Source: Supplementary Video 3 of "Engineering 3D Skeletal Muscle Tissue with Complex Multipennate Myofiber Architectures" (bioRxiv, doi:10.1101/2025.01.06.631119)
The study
The authors 3D print cell-free collagen type I scaffolds whose filaments are laid out like different muscle architectures, cast C2C12 mouse myoblasts in a collagen/Matrigel gel around them, culture them between anchor posts (5 days in growth medium, then differentiation medium), and test the structure and function of the tissues.

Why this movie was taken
It is part of the functional tests, one movie per architecture. This is one representative tissue on a bipennate scaffold (filaments designed at -30°/+30° to the long axis), after about 14 days of culture. Greyscale is the calcium dye Cal-520 AM (brighter when calcium rises), seen from above by epifluorescence stereomicroscopy at 37 °C. Parallel platinum electrodes deliver field pulses (90 V, 10 ms) at 1, 5, 10 and 20 Hz; the frequency is printed at top left. The last usable frame reads 10 Hz and is dimmed, so a 20 Hz part is not confirmed in this file. Single panel, acquired at 100 frames per second; playback speed not stated and no clock. Scale bar 1 mm.

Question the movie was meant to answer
How do calcium signal and movement in this tissue behave under field stimulation, where in the tissue, and does this differ between frequencies?

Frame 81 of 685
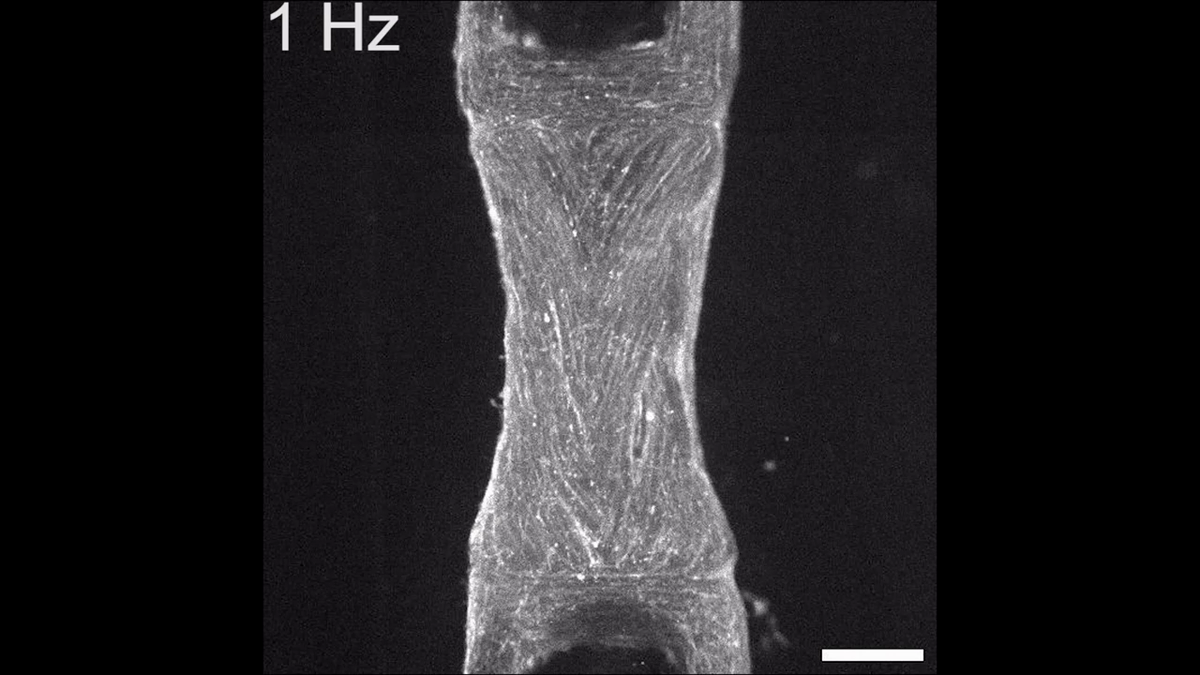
This engineered muscle is a sheet of C2C12 cells that have compacted a collagen/Matrigel gel around a printed collagen scaffold and, after about two weeks, should largely have fused into multinucleated myotubes. The tissue narrows between its two anchor ends, as expected when cells pull on a gel held at both ends. Fine strands, probably myotubes and aligned cells, slant from both flanks and converge in a V on the midline, so the cells have followed the bipennate scaffold. Near the anchors they run crosswise, wrapping the posts, and along the free edges they run lengthwise.

In such myotubes, a field pulse depolarises the membrane, the sarcoplasmic reticulum releases calcium through ryanodine receptors, and myosin pulls on actin until SERCA pumps the calcium back. At 1 Hz each transient should have time to decay; at higher rates they may sum towards tetanus. The movie tests this and where the tissue responds.

The myotubes are in the tail of a transient. During the fade-in the slanted bundles inside the lower anchor brightened relative to the crosswise bands, then sank back most of the way by this frame. A few brighter strands and round spots remain, which could be calcium-loaded or dying cells, or simply more dye or thickness.

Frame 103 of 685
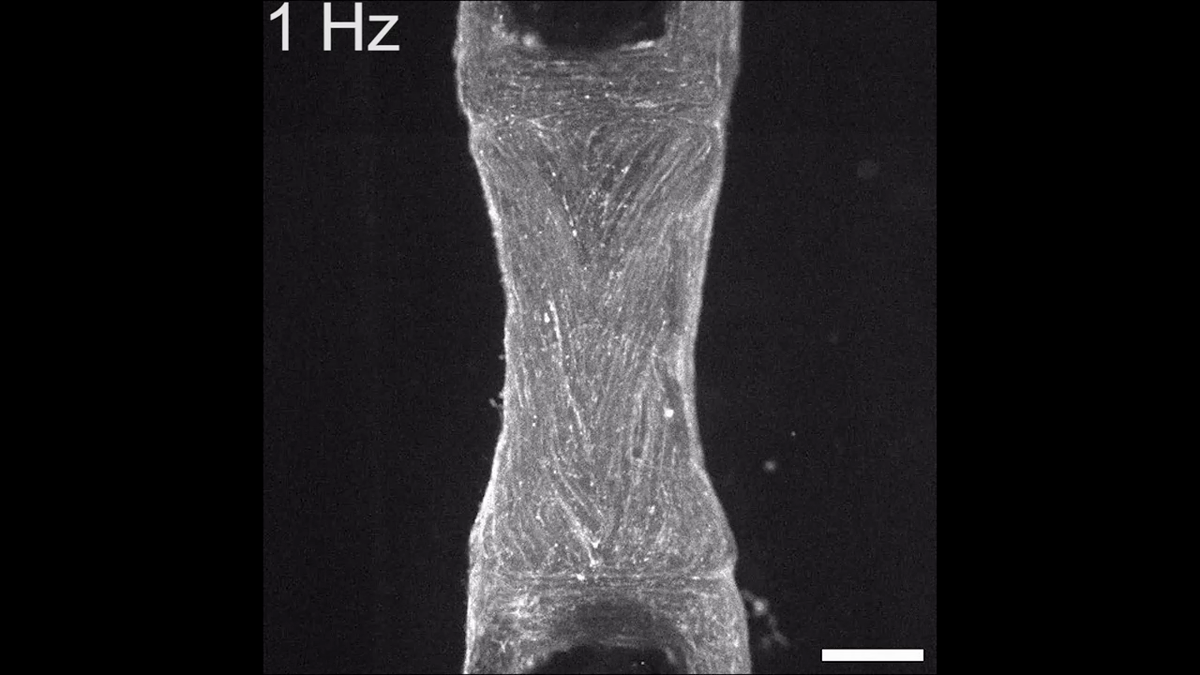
For most of this interval the myotubes finish clearing calcium and come to rest: Cal-520 slips by a few per cent and the tissue lengthens by a last 5 µm or so, then both are flat. In the last frame a new calcium rise begins, as a field pulse would produce. It is confined to the tissue from the waist down and grows towards the lower anchor, where the left flank and slanted bundles brighten most, while both arms above the waist are unchanged. This fits myotubes releasing calcium from the sarcoplasmic reticulum. A camera that exposes line by line would give the same gradient if the pulse fell within one exposure, so it does not show a wave spreading from that end. One frame of increase is little more than a start.

The tissue has not yet shortened by a measurable amount. Force normally lags calcium in muscle, so this does not show failed contraction.

The brightest round spot slides steadily past stationary strands while a speck outside also drifts, so it is probably a loose cell or debris carried by the medium, not a calcium-loaded cell within the tissue as I suggested.

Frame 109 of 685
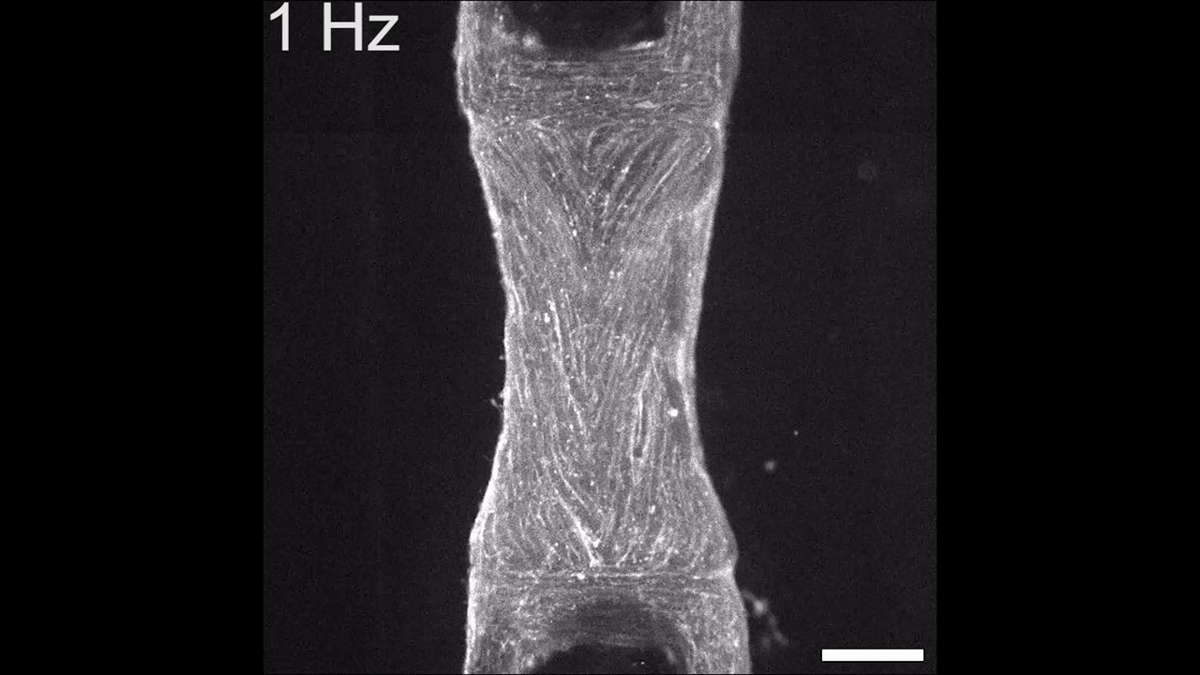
The myotubes fire one synchronous calcium transient, twitch, and are already clearing the calcium, which confirms the rise I suspected. Cal-520 jumps within a frame or two in both arms of the V and along the left free edge, then fades over the next several frames, with many strands still standing out at the end. This fast-up, slower-down shape fits near-simultaneous sarcoplasmic reticulum release after a field pulse, then SERCA reuptake and calcium leaving buffers and dye.

The response is strand by strand: slanted bundles gain roughly a third over rest, the crosswise bands at the anchors only about a tenth, perhaps because they hold fewer mature myotubes or lie differently in the field. The dark surroundings do not brighten, arguing against a lamp flicker.

The twitch is small but clear. Both anchor ends are drawn towards the waist, together by about 18 µm, or 0.4% of the length between them, and the waist shifts about 7 µm towards the right edge. Shortening is greatest about two frames after calcium peaks, while Cal-520 is already falling, as expected when force lags calcium. Debris outside the tissue stays put, so this is not stage movement.

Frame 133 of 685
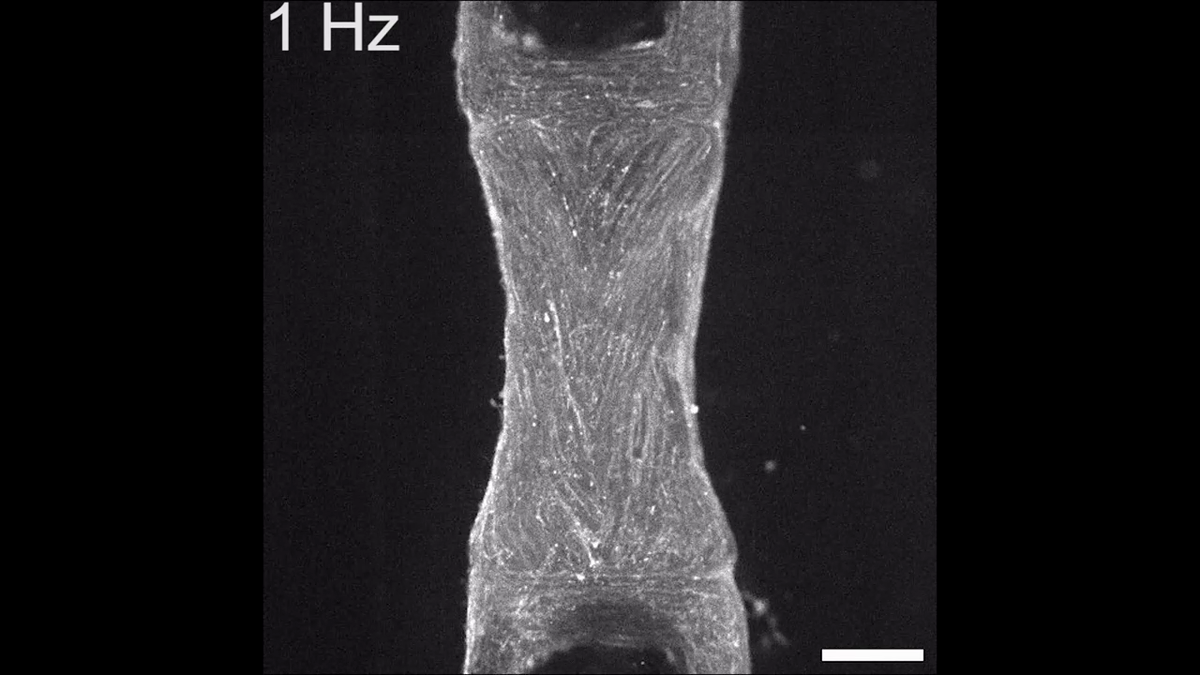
The myotubes finish clearing the calcium they released and settle back towards rest, with no second full transient in this interval. Cal-520 falls steeply at first, over roughly the first eight frames, then only slowly, as expected when SERCA pumps hardest while cytosolic calcium is high and buffers and dye give up the remainder. The loss is again strand by strand: slanted bundles on both flanks just inside the lower anchor sink into the background, which marks them as responders, and argues against bleaching.

The long strand in the left arm and the tip of the V dim too but remain bright, so part of their signal is not pulse-driven; more dye, thicker tissue or raised resting calcium could each explain it. Most of the transient is therefore cleared before another pulse arrives, so 1 Hz shows little sign of summation so far.

The tissue relaxes along with the calcium: the anchor ends move apart by the last 12 µm of the twitch and reach resting length within about ten frames, so the scaffold and posts spring back as cross-bridges let go. The loose cell or debris drifts on to the tissue's right edge, supporting passive transport by the medium.

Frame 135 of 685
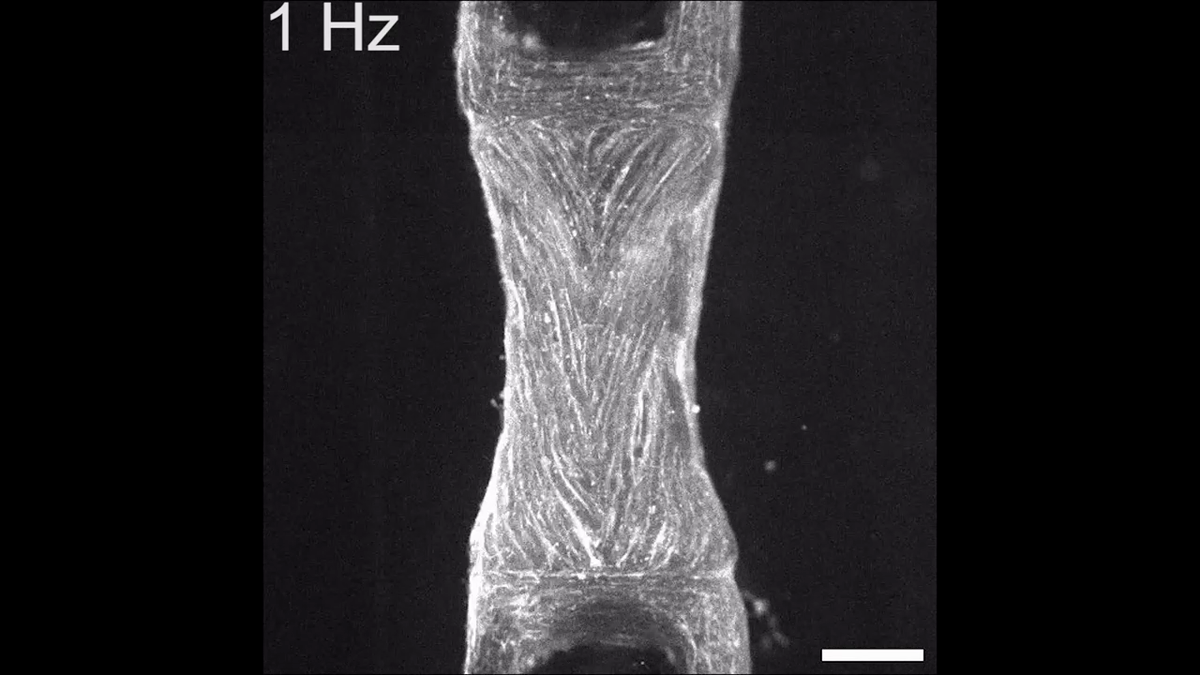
The myotubes fire a second synchronous calcium transient at full video brightness and shorten again, so they follow the 1 Hz pulses. Cal-520 jumps within two frames, about 30 frames after the first rise. If these are successive pulses, each frame spans roughly 33 ms of real time, and the earlier steep decay took about a quarter of a second. The sarcoplasmic reticulum had therefore refilled enough to release strongly again.

The same places respond: slanted strands in both arms of the V and the left flank near the lower anchor. Repetition points to fixed differences in myotube maturity, density or dye loading rather than chance firing. Several strands beside the long left-arm strand emerge from the background, and part of the right free edge brightens too. The crosswise band at the upper anchor again changes little.

The anchor ends have already been drawn together by about 14 µm, so contraction starts within two frames of the calcium rise, and the waist again shifts towards the right edge.

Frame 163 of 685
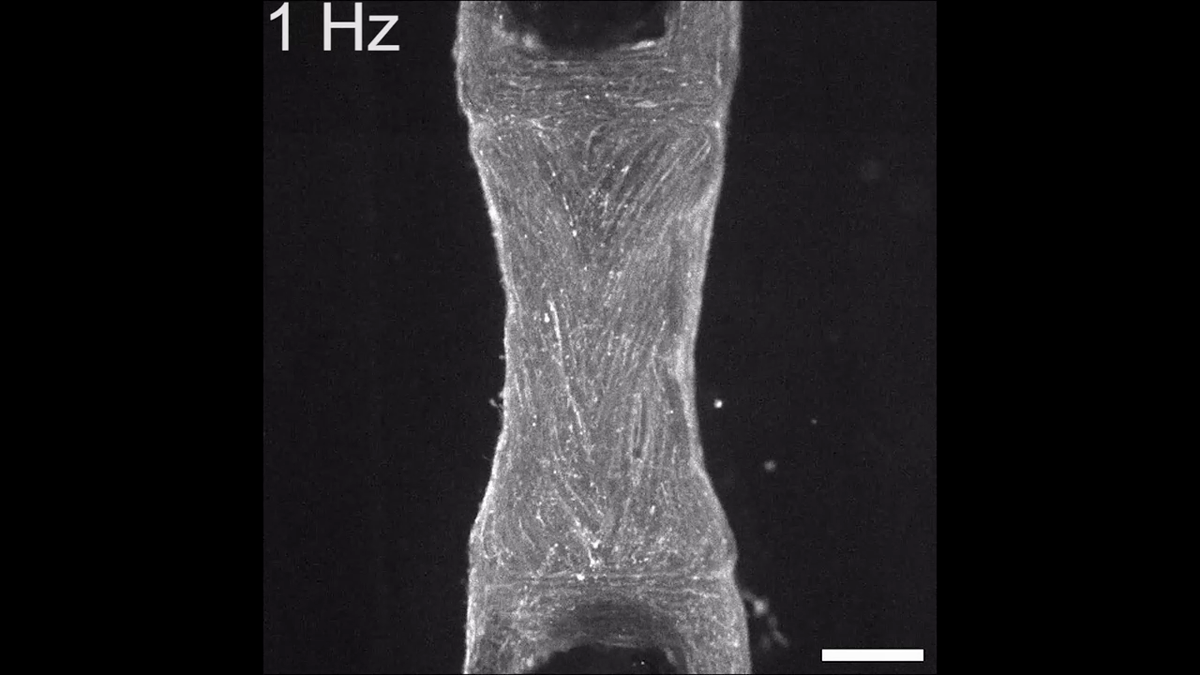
The myotubes clear their second calcium load and return to rest, so each 1 Hz pulse is handled as a separate transient. Most of the Cal-520 signal is lost within about five frames, near 0.17 s on my inferred timing, followed by a long shallow tail. This repeats the earlier decay and fits fast SERCA uptake, then slow release from buffers and dye. By the end, just before the next pulse, the strands are about as dim as before the second rise, so residual calcium is not visibly building up.

The left flank and the slanted bundles near the lower anchor lose most signal. The patch on the right free edge at the waist fades more gradually, as do the margins of the slit in the right arm, perhaps because their cells clear calcium more slowly, while the long left-arm strand stays bright.

Shortening peaks at about 18 µm two frames in, then falls to about 5 µm by six frames after the calcium peak and to nothing by the end, so the muscle relaxes fully between pulses. The loose cell or debris has now drifted off the tissue into the medium, confirming that it is not part of the muscle.

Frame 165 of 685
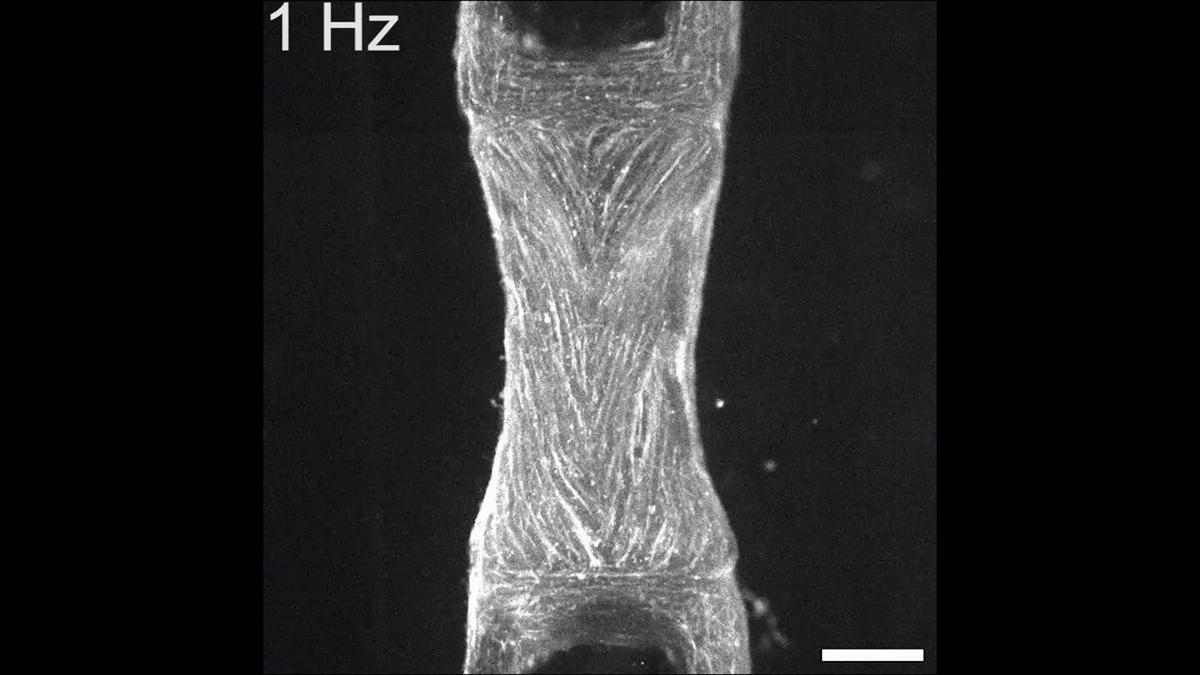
The myotubes fire a third synchronous transient, again about 30 frames after the last, so the tissue keeps following the pulses one for one. Cal-520 rises across both arms of the V within about two frames, under 70 ms on my inferred timing. No strand clearly leads, which fits the field exciting many separate myotubes at once rather than activity spreading from a pacemaker region.

The same myotubes respond again: slanted bundles converging on the midline, the left flank near the lower anchor, and the patch at the right waist. In the right arm above the waist the rise is diffuse, probably from myotubes below the focal plane. Lengthwise strands beside the upper post also brighten, so the anchor regions are not silent; mainly their crosswise bands respond weakly.

The twitch is under way as well: the anchor ends are about 15 µm closer together than at rest, much as at the same stage of the previous pulse.

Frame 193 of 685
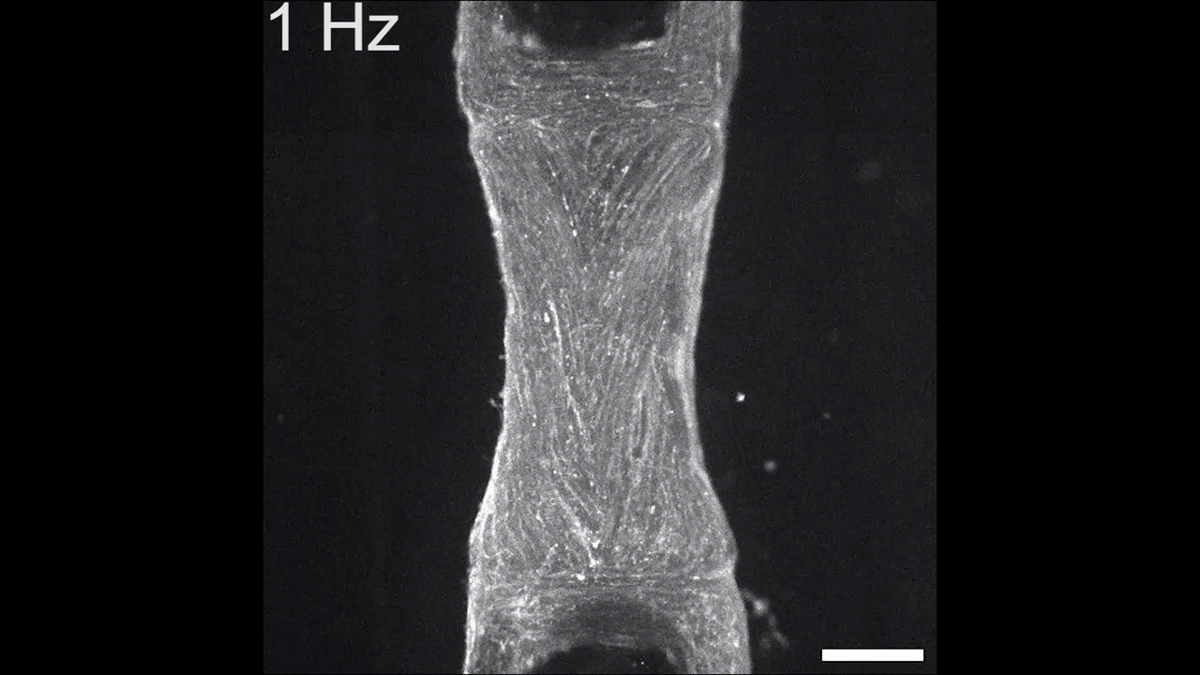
The myotubes clear their third calcium load and return to rest, and a fourth release is just starting. Cal-520 falls steeply over the first nine frames or so, about 0.3 s on my inferred timing, and is nearly flat for the next ten or more. The slanted bundles inside the lower anchor fade to about their earlier resting level, so SERCA again keeps pace with 1 Hz and no residual calcium visibly accumulates. The right-waist patch again fades more gradually, supporting slower clearance there, though thicker or out-of-focus tissue could blur its decay.

In the last frame the lower half of the tissue brightens slightly, about 28 frames after the third rise, increasingly towards the lower anchor as it did at the first onset, while strong responders above the waist are still at rest. A camera exposing line by line could produce this, so it does not show an early-firing group or spread.

The third twitch peaks at about 19 µm of shortening just after calcium does, then relaxes completely. Equal twitches from equal transients suggest that contraction is not tiring at this rate.

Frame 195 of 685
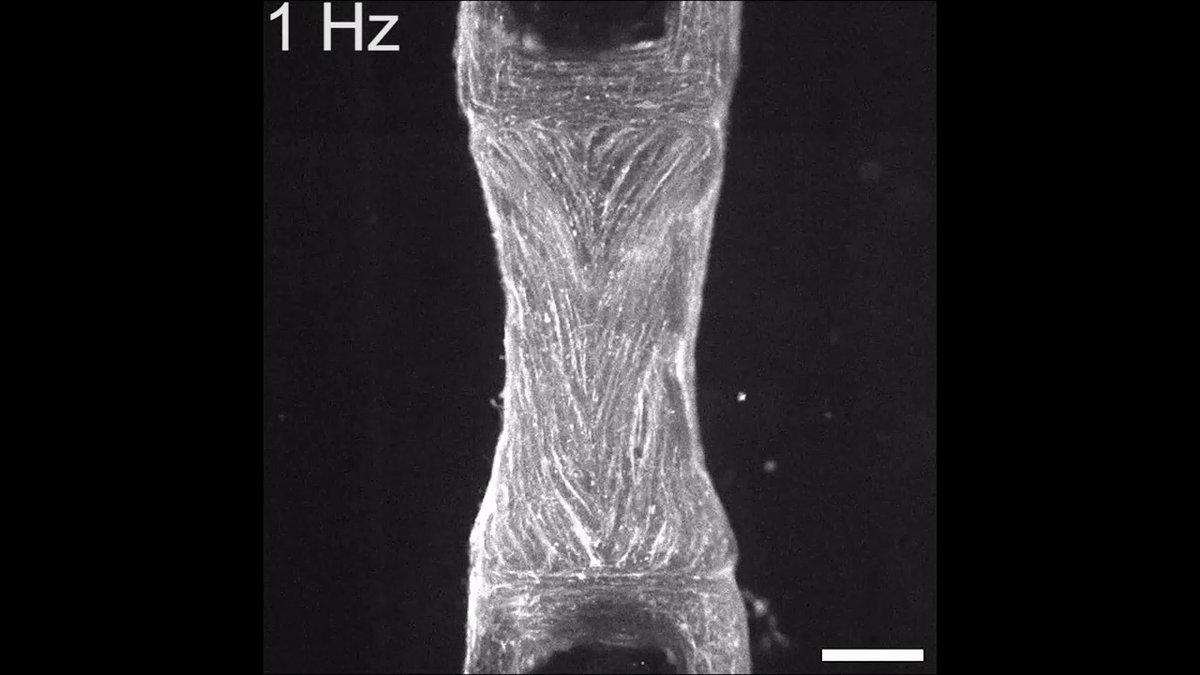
The myotubes fire their fourth synchronous transient, confirming the faint start in the last frame, and twitch again; the tissue keeps following the pulses one for one, about 30 frames apart. Within two frames, Cal-520 rises in both arms of the V, along the left flank and in the lengthwise strands beside the upper post. The lower half's head start is thus no more than about two frames. Strong responders simply crossing visibility first do not explain it, because equally strong strands in the upper left arm had not begun; line-by-line camera exposure is more likely, although very fast spread cannot be excluded.

The left arm above the waist, nearly featureless at rest, resolves into many slanted strands, so these myotubes hold low resting calcium yet release strongly when excited. A dark lengthwise strip inside the right free edge and a short crosswise strand on the midline barely change; the strip may be cell-poor or scaffold, and the strand perhaps non-muscle or unfused cells.

The anchor ends are already drawn together by about 13 µm during the rise.

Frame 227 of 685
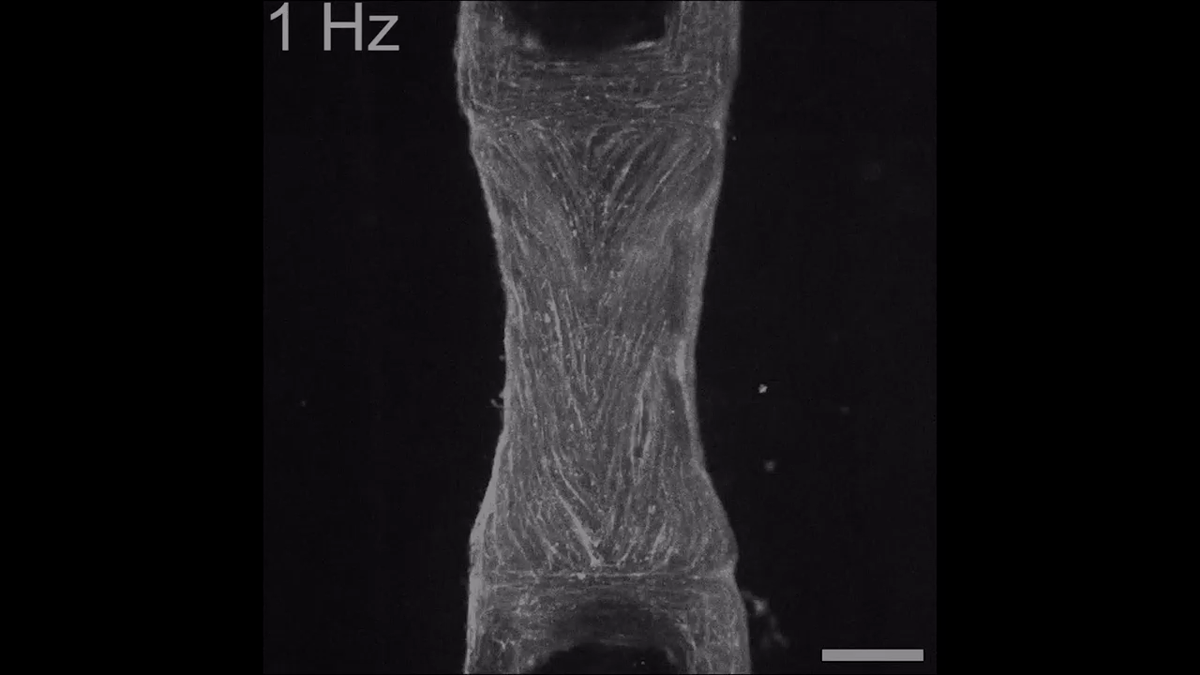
The myotubes clear their fourth calcium load, rest, and then fire a fifth synchronous transient with a twitch. Cal-520 loses most of its rise within the first five frames, under 0.2 s on my inferred timing, then stays nearly flat for around twenty frames, so SERCA again restores the resting level before the next pulse and nothing visibly accumulates at 1 Hz.

The last frame is darker overall, but the printed label and scale bar dim as well, so this is a video fade, not calcium loss. Beneath it, slanted bundles in both arms, the lower left flank and the strands flanking the V tip stand out from their neighbours as they did just after earlier peaks; they stood out most two frames before the end, 30 frames after the fourth peak. The same responders have thus been recruited again. Set against the fading scale bar, the rise is roughly as large as before, though the fade makes this approximate.

The anchor ends close by about 18 µm, the same as in earlier twitches, so the 1 Hz series shows repeatable calcium release, contraction and full relaxation.

